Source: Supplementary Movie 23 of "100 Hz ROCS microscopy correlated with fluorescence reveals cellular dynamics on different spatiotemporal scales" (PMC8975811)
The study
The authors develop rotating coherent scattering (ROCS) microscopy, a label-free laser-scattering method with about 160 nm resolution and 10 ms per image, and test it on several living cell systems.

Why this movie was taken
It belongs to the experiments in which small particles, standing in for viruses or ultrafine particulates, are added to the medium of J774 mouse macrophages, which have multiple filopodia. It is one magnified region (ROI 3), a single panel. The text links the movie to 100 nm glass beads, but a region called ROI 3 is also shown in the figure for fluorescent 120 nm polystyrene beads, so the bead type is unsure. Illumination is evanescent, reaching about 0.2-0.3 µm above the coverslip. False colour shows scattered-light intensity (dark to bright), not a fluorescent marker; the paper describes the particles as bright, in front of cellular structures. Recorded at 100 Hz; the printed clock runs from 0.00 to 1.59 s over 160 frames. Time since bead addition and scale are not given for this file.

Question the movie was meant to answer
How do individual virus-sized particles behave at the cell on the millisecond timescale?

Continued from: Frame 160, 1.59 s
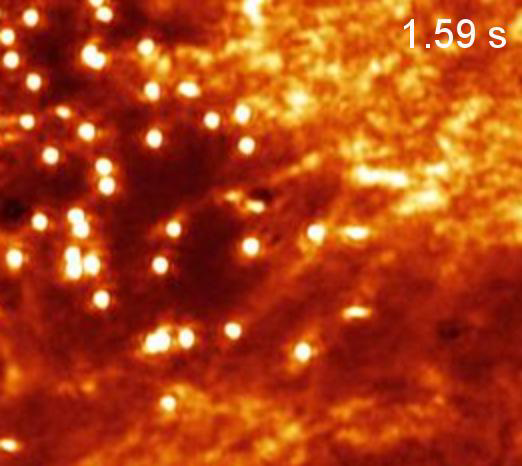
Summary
The macrophage underside and the nearby surface act as a sparse, mostly reversible trap for virus-sized beads. Almost forty beads are already held at 0.00 s, and nearly all remain near their starting places at 1.59 s. Many move only about 5-10 nm between images, no more than beads on areas without visible cell in the study's whole-cell movie, so they may be stuck to glass; a minority jitter by about 20 nm or creep, as on flexible tethers or moving membrane. Usually one to three mobile beads are present at once. They enter the evanescent layer, move in irregular steps, meet held beads and usually leave. Most contacts last one to three images; longer ones span 0.20-0.26, 0.36-0.41, 0.60-0.65 and 1.00-1.05 s. One apparent wanderer can be followed through most images at 0.21-0.60 s along the macrophage margin and thin region, stepping about 0.3 µm between images. Only one newcomer stays: it steps in from 1.31 s, stops at 1.34 s and is still there at 1.59 s. The main cytoplasmic texture fluctuates without large rearrangement, the strands do not visibly retract, and no uptake is seen, which fits the minutes J774 cells need to begin taking up nanoparticles (PMC4222452).

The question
The movie answers this partly. Individual beads either stay at fixed sites or diffuse near the surface, making brief, repeated contacts. The held class is clear when 0.00 s is compared with 1.59 s. Reversible contact is best shown at 0.20-0.27 s and 1.00-1.06 s, and the best capture candidate at 1.31-1.59 s. The timescale itself is in doubt. The whole-cell movie carries the same images with a clock running to 7.95 s, and in a third movie of this recording the 2 Hz fluorescence flashes recur every ten images. That fits 50 ms per image, so real durations are probably about five times those printed. The wanderer's steps would then mean diffusion roughly seven times slower than for a free bead, but only mildly slowed if the printed clock is right. Those fluorescence flashes also make the fluorescent 120 nm polystyrene beads the likelier type. Still unresolved are bead identity when a signal fades, height above the coverslip, whether beads bind membrane, glass or each other, and whether any contact leads to uptake. Because beads also stay put where no cell is visible, holding alone does not show a macrophage contribution.

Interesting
1. One held bead below the macrophage margin moves about 0.33 µm in all, roughly one image width, mostly in one direction. It does so in jumps near 0.39, 0.73 and 1.15 s, separated by plateaus. Jumps favour hopping between attachment sites over smooth transport, but its mean speed would be about 40 nm/s on the slower clock, similar to the retrograde actin flow that carries virus particles along protrusions of HeLa cells (PMC2518865). I am confident of the jumps but not of the cause. Longer tracking with labelled actin, with and without latrunculin, would test this.

2. A touching pair near the region's upper edge swings broadly between upright and about 45 degrees until about 1.3 s, then stays tilted at more than 30 degrees to the end. Continuous swinging followed by a settled arrangement, perhaps a new bond, fits better than switching between two states. My confidence is moderate. Longer tracking compared with pairs on bare glass would test it.

3. Visitors often return to the same held bead, as at 0.84-0.88, 1.02-1.04 and 1.07-1.16 s. Weak adhesion or slowed diffusion beside membrane could favour this, but successive visitors are possible. My confidence is low. Contact times on cells, bare glass and receptor-blocked cells, using two bead colours at low density, would help.

